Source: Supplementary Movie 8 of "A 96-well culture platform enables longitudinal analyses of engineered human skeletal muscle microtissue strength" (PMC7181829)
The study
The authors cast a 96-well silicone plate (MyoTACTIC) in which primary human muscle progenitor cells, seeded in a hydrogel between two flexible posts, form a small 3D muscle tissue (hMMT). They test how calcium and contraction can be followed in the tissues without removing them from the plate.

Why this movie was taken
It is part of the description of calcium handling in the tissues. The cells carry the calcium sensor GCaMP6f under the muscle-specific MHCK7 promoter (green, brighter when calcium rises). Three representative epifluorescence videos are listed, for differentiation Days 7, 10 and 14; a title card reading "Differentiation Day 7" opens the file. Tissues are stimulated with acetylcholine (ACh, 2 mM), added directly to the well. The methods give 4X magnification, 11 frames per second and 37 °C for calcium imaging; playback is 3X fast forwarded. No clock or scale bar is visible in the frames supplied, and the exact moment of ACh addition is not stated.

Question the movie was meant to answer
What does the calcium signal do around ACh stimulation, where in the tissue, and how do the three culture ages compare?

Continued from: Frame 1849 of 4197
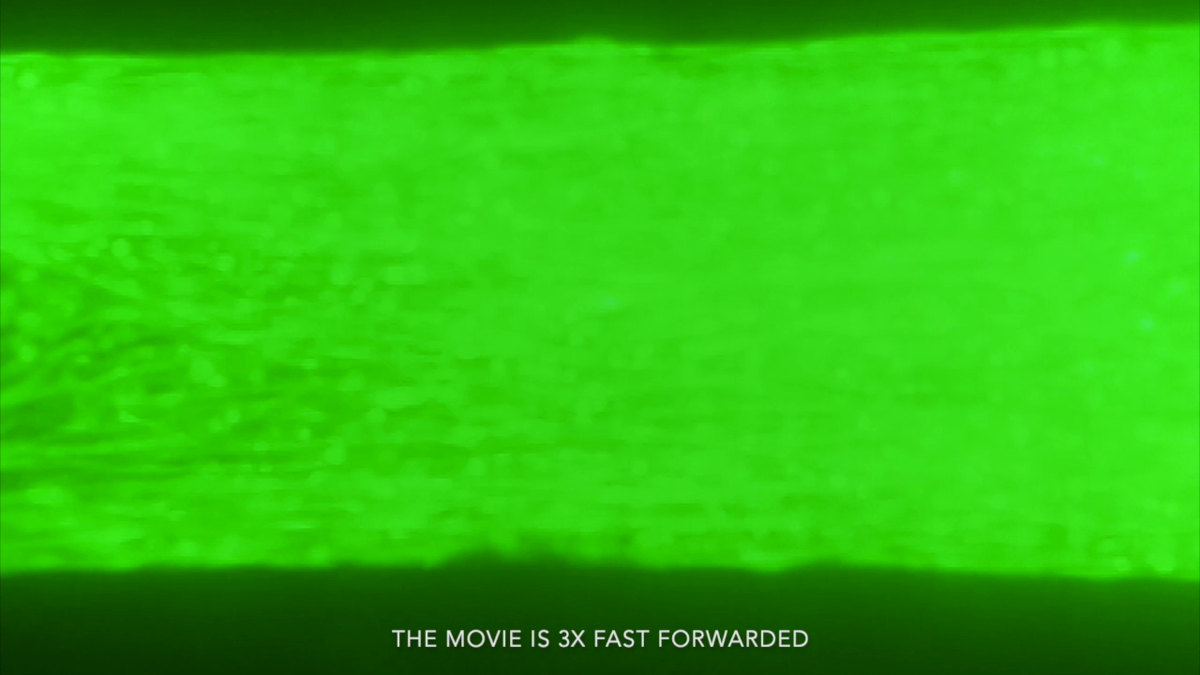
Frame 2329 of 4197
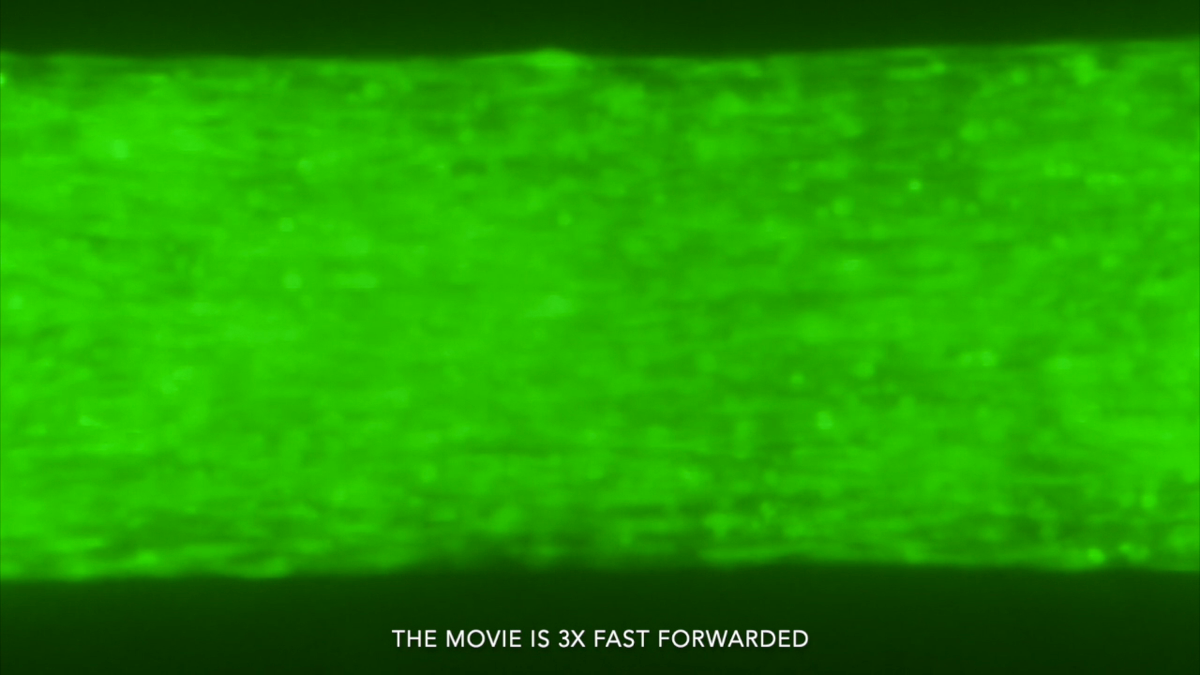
The Day 10 tissue completes its calcium rise, then slowly clears it in roughly the order it was recruited. The last core myotubes at the late-responding end fill, GCaMP6f holds near saturation, and then both margins dim ahead of the core. Much of the earlier-responding half falls further than the late-filling end, although its outermost part stays fairly bright.

As at Day 7, this pattern fits nicotinic receptors desensitizing first where ACh probably arrived first, leaving SERCA and surface extrusion to outpace release and entry. Store depletion is an alternative. Small rounded cells and short axial segments reappear as bright spots, so clearance or sensor content differs between cells.

The tissue contracts and then largely relaxes. Cells near the early end and the margin bump start back toward the late end while cells in the late end hold their place, so the visible length shortens to about 3.4% near frame 1950: late myotubes are probably still pulling as the early ones ease. The late end then slides back too, and shortening falls below 1% by about 2310, while GCaMP6f keeps more than three quarters of its displayed rise. Sensor saturation probably hides the calcium fall that releases this tension. Calcium remains high, so its recovery is incomplete.

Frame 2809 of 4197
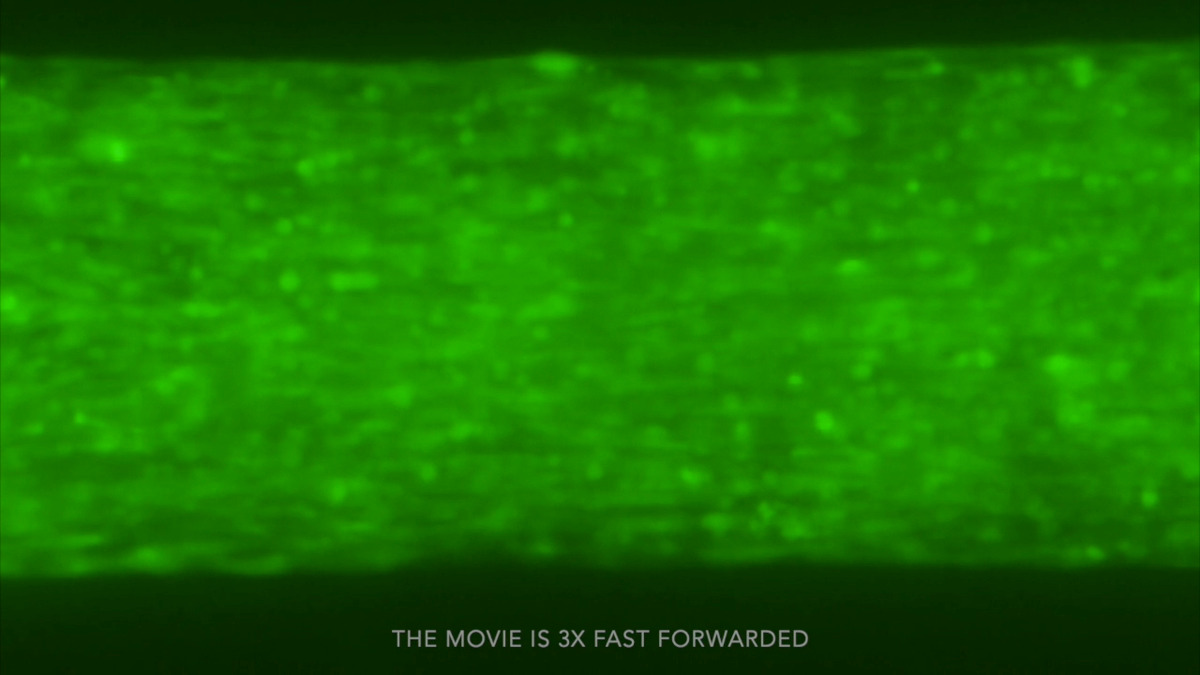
The Day 10 tissue keeps clearing calcium smoothly, and its late-responding end is catching up with the rest. GCaMP6f falls most there, while the outermost part of the early end, which had stayed bright, also dims; the tissue is now nearly even along its axis. This repeats Day 7 and fits an ACh drive fading later where it arrived later, probably through receptor desensitization, so that SERCA and surface extrusion gain on release and entry.

Rounded cells and short axial segments emerge mainly because their neighbours dim. They persist without clear flares, so the asynchronous activity seen at rest has not visibly resumed, perhaps because residual depolarization or depleted stores suppress it, although brief events could be missed over the raised background.

Recovery is less complete than at Day 7: about 900 frames after the peak, roughly half of the displayed rise remains, against a quarter there. That need not mean weaker pumps, because a deeper saturation would delay the visible fall, and companion electrical twitches at this age clear most of their signal within about 40 frames. The fading ACh drive is therefore the likelier limit. The margin bump barely moves, so further relaxation is small; slight narrowing of the late end may be partly fading glow.

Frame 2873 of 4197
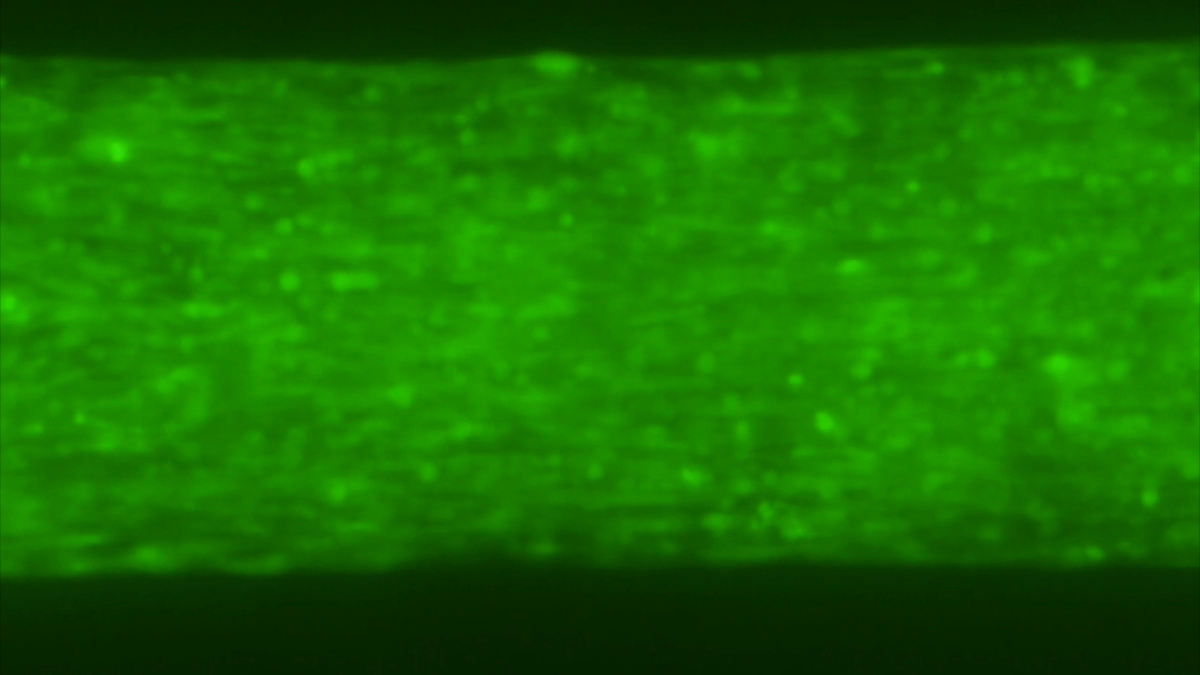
The Day 10 tissue is in the slow tail of its calcium recovery. GCaMP6f slips only slightly, by a similar small amount across the tissue, and signal is still above the resting level seen before the response. SERCA and surface extrusion are probably only just outpacing residual entry or leak, as at the end of the Day 7 clip; a little bleaching could produce the same faint decline.

The same rounded cells and short axial segments stay bright without flaring, so spontaneous transients have still not visibly returned. Steady brightness through this tail fits higher sensor content or sustained calcium in those cells, and the signal alone cannot separate the two. The margins and the bump hold their positions, so no further shortening or relaxation is detectable and any remaining tension is steady. If the clip ends here, as the fading caption suggests, full recovery will not have been recorded at this age either.

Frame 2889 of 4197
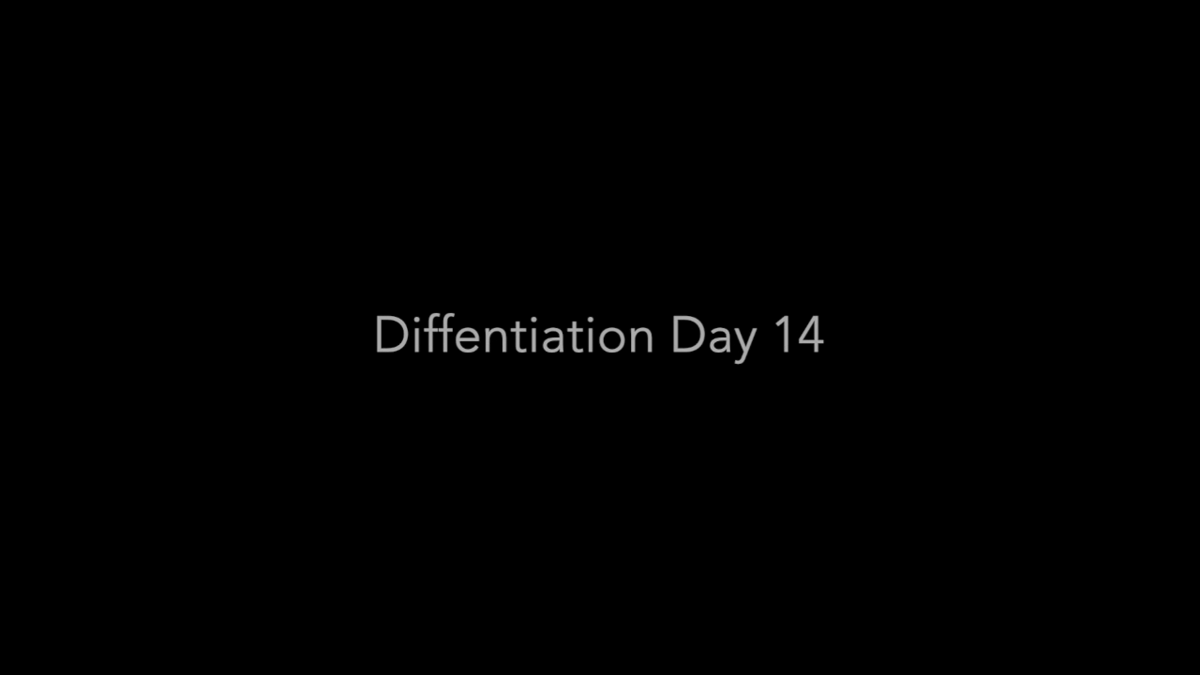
The Day 10 tissue leaves the record with its calcium still raised: the clip cuts off with GCaMP6f above the resting level and no return of spontaneous flares, so neither age so far shows a complete recovery. The abrupt loss of signal is the end of the clip, not calcium clearance, and the Day 14 tissue is so far only a title, so its resting state is unknown.

Day 7 and Day 10 shared a response that began at the surface and a slow decline, which points to ACh arrival and a fading receptor drive as the main pacemakers at both ages. Both tissues shortened and then relaxed well before GCaMP6f had fallen far, but Day 10 moved more. If contractile maturation explains that difference, Day 14 myotubes should probably shorten at least as clearly. If excitability or release machinery has matured further, recruitment may be more synchronous. A similar slow, margin-led response would instead suggest that ACh delivery and desensitization still dominate.

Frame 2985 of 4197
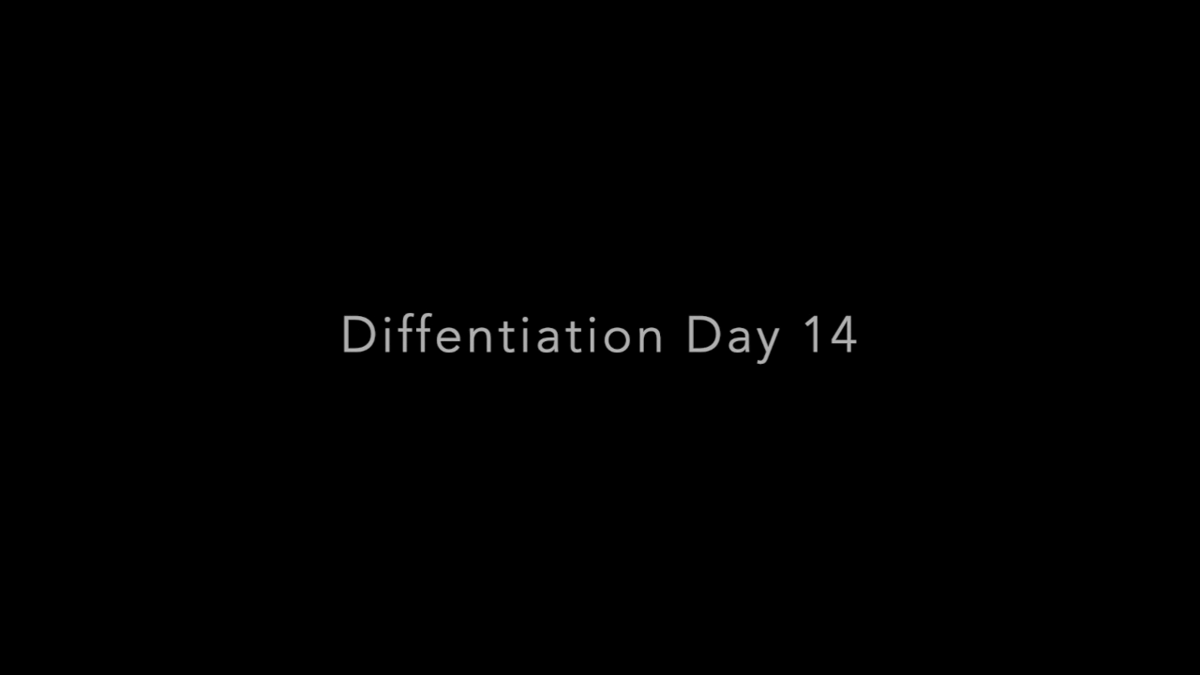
The Day 14 tissue has still not appeared: this whole interval is its title card, so nothing can be read about its resting calcium, myotube structure or contraction, and the darkness is not a quiet baseline.

Its rest period, once visible, will be informative before any ACh acts. Day 10 myotubes and rounded cells flared independently, so continued asynchronous transients at Day 14 would suggest that cell-autonomous release or excitability persists, whereas coordinated flashes along whole myotubes, perhaps with twitching, would point to better-developed membrane excitability and Cav1.1–RyR1 coupling. In developing muscle generally, nicotinic receptors also shift from fetal to adult subunits, but that depends largely on innervation, which this culture lacks. Receptor kinetics may therefore change little by Day 14, and a slow, desensitization-like decline could recur even if stores, SERCA and sarcomeres have matured.

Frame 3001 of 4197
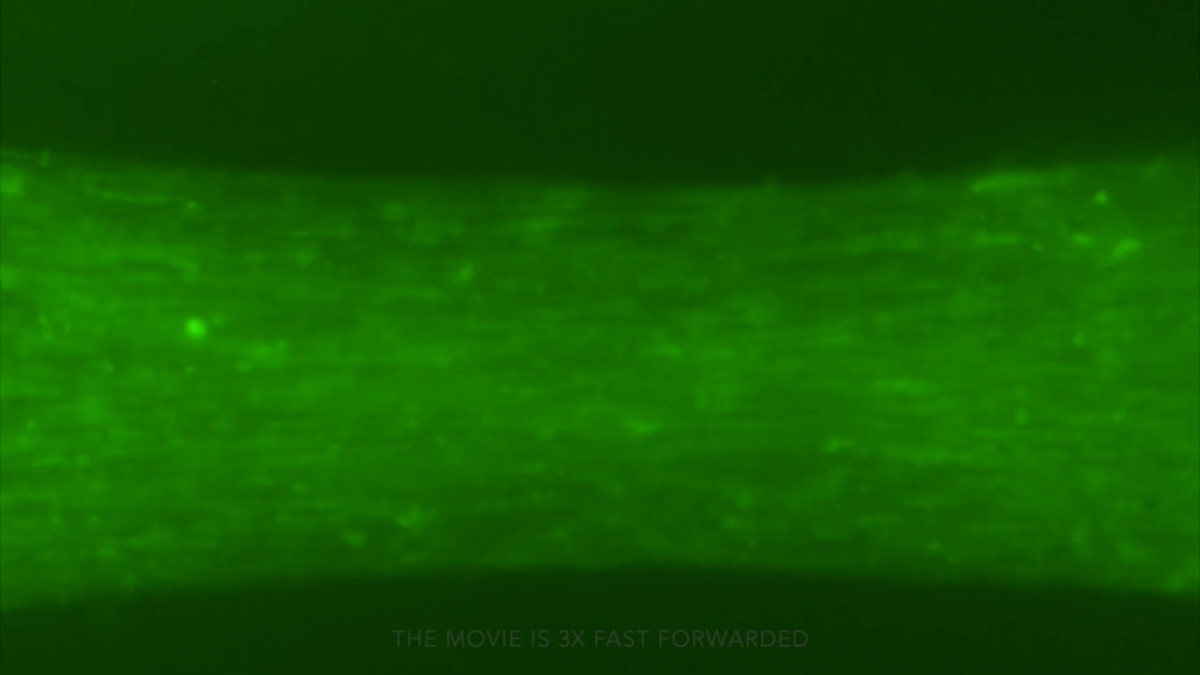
The Day 14 tissue appears in what is probably its resting state, before ACh acts: GCaMP6f is moderate from margin to margin, and neither the edges nor one end lead as they did during the earlier responses. Fine streaks run along the whole tissue, as expected of densely packed myotubes aligned by the tension between the posts. The margins bow inward midway, which fits cells having compacted the gel against those anchors.

One rounded cell in the core is much brighter than its neighbours, and scattered short segments stand out, several near one margin. At Day 10 some such bright elements proved to be mid-transient and others stayed constant, so a single view cannot tell spontaneous calcium release from high sensor content or a damaged cell. The diffuse signal likewise mixes resting calcium, accumulated sensor and out-of-focus light, so it does not show that resting calcium differs from Day 10. Spontaneous activity and contraction cannot yet be judged.

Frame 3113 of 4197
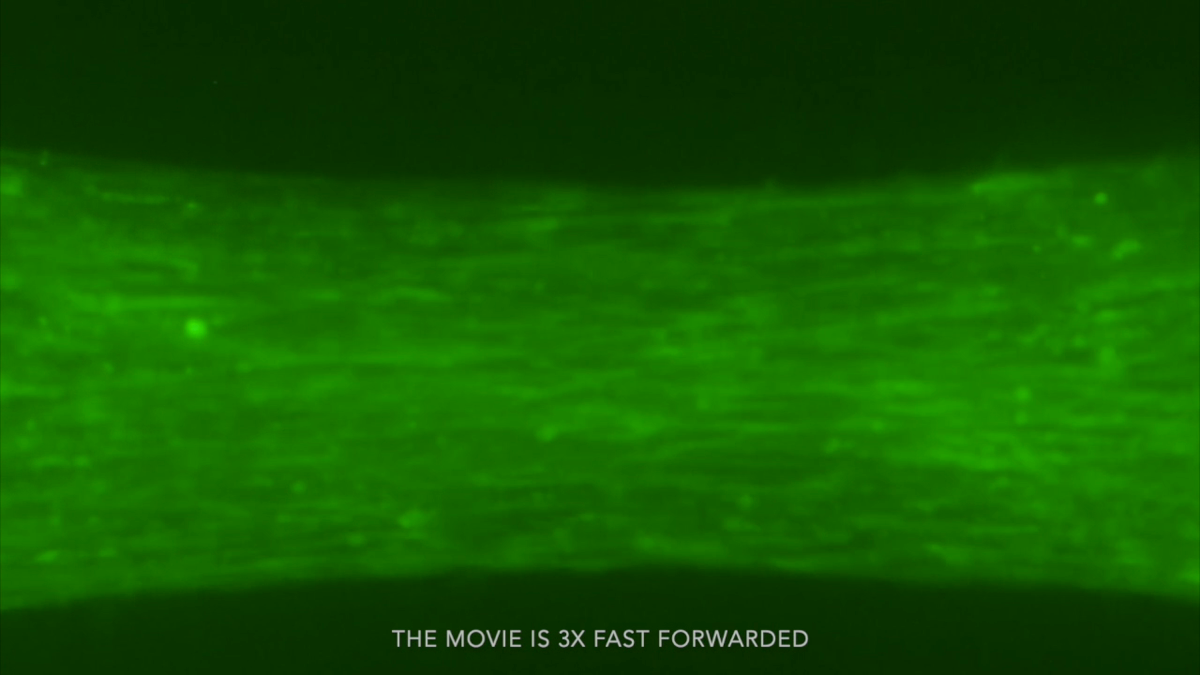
The Day 14 tissue passes from spontaneous activity into the start of a tissue-wide calcium rise. At rest, some cells act alone: a rounded cell near one end brightens and stays up, while another rounded cell and a few short axial segments flare and fade without recruiting neighbours. The very bright rounded cell in the core stays constant, so it more likely carries extra sensor or sustained calcium.

A more mature kind of event also appears. Near frames 3018 and 3088–3095, a few thin myotubes light along much or nearly all of the visible length, some side by side, and recover within a few frames while the rest of the tissue stays quiet. A signal that fills a whole fibre this fast fits an action potential or other depolarization driving release along its length, though no twitch is visible. Day 10 showed mostly spots and shorter segments.

After these flashes the tissue returns to rest, then GCaMP6f rises in many long myotubes at once, strongest near the end with the persistent rounded cell. So many cells joining fits ACh arriving, though its addition is not seen. Neither margin clearly leads at this onset, which weakens surface-to-core diffusion as the sole pacemaker; conduction along excitable myotubes or different ACh mixing could explain it. The margins barely move, so shortening is not yet evident.

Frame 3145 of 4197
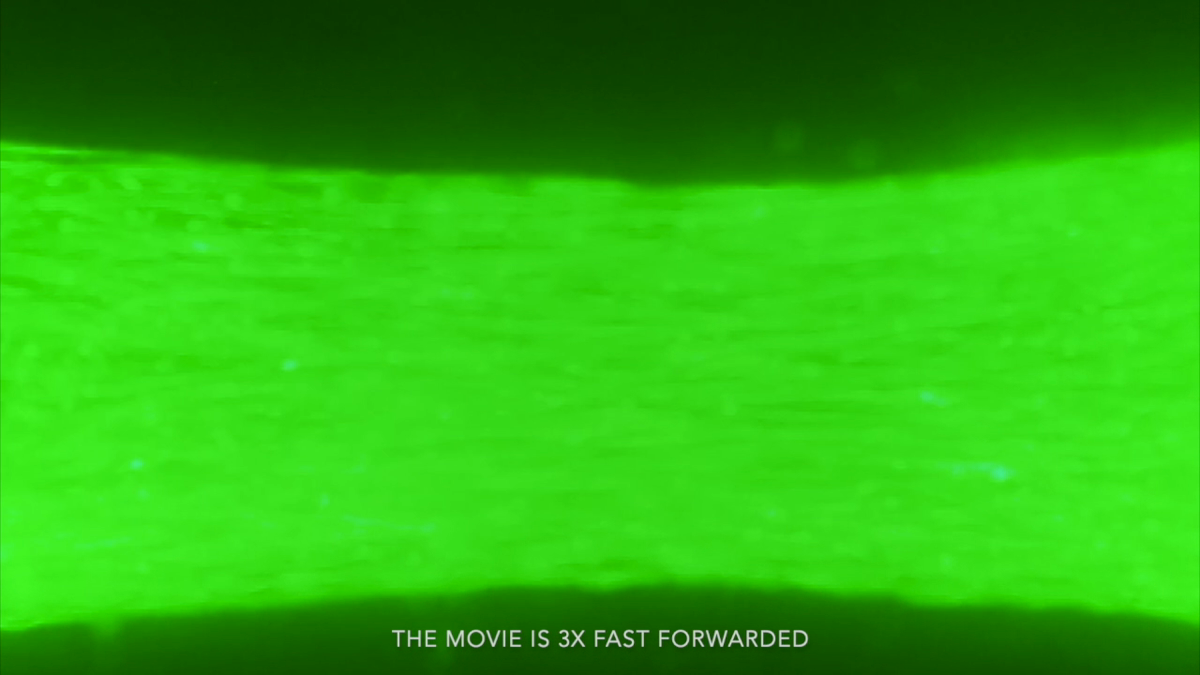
The Day 14 tissue turns its early calcium rise into a near-saturating response, steepest at the start. GCaMP6f jumps in most myotubes almost together; the end that led fills first, along with much of one margin, while the opposite margin at the far end fills last. There, separate long myotubes light before the gaps between them, and rounded cells appear as the corner fills. A late margin argues against simple surface-to-core diffusion. Uneven ACh delivery, more excitable long myotubes or differing receptor levels could produce this order.

The tissue contracts with this rise. Its texture is drawn toward the early-responding end, by about a tenth of the tissue's width at the late end and about half as far elsewhere, so the visible length shortens by more than 3% and the tissue thickens, though glow exaggerates the thickening. The pull begins as soon as most myotubes light and has levelled off by the end, so tension then holds. The constantly bright rounded cell is lost in the surrounding signal; the bright cell that appears nearer the tissue's midpoint lies in a different row, so it is probably another cell. Saturation hides the peak, and no clearance has begun.

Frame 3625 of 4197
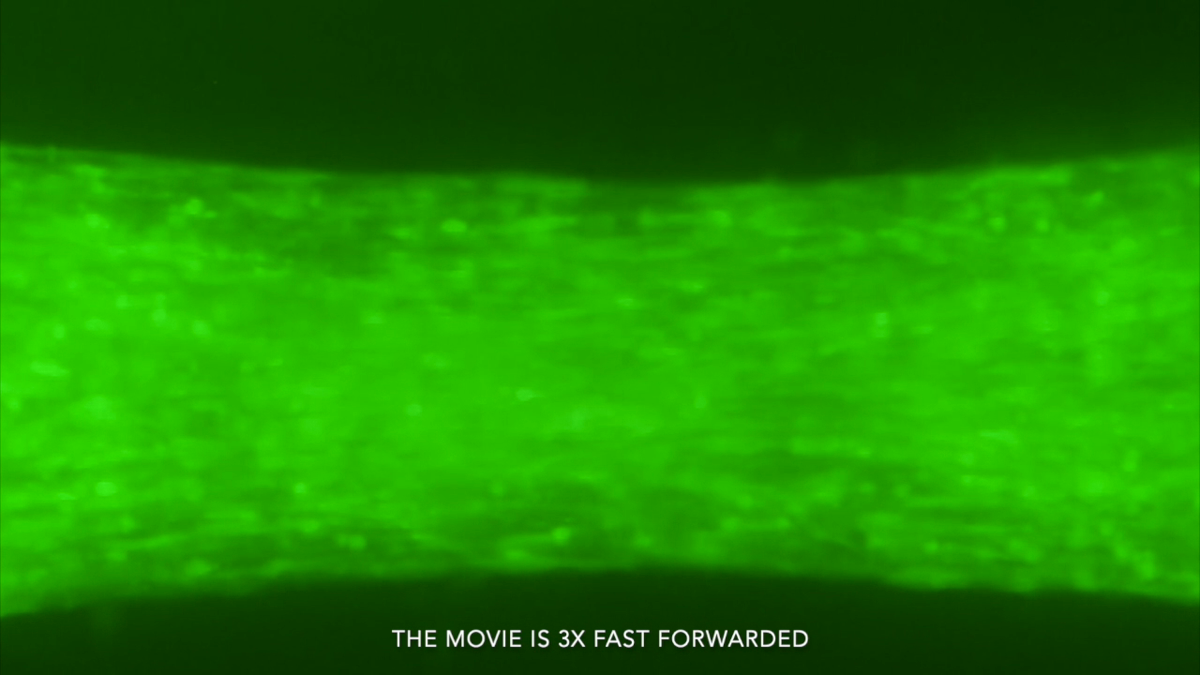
The Day 14 tissue finishes its calcium rise at peak contraction, relaxes, and begins a sustained calcium decline. The visible length is shortest, by about 3.7%, near frames 3150–3165. Landmark cells and the notch in one margin then slide back toward the late-responding end, and the shortening falls to about 1.2% by 3290 while GCaMP6f has hardly dropped. Landmarks in the middle briefly pass their resting places before settling, so late myotubes probably still pull a little as earlier ones relax. Sensor saturation probably hides the calcium fall that lets tension go.

GCaMP6f dims at both margins first, while the core, especially toward the late end, stays high. The late-filling margin also dims ahead of the core, so recovery does not simply reverse the recruitment order here. Surface myotubes may desensitize or clear calcium sooner, but the thicker core also adds more out-of-focus light and leaves saturation later. Continued ACh with desensitizing receptors, while SERCA refills the stores, remains the likely drive.

The fall then slows, and rounded cells and short myotube segments emerge beside dimmer neighbours, without clear spontaneous flares. Recovery is incomplete.

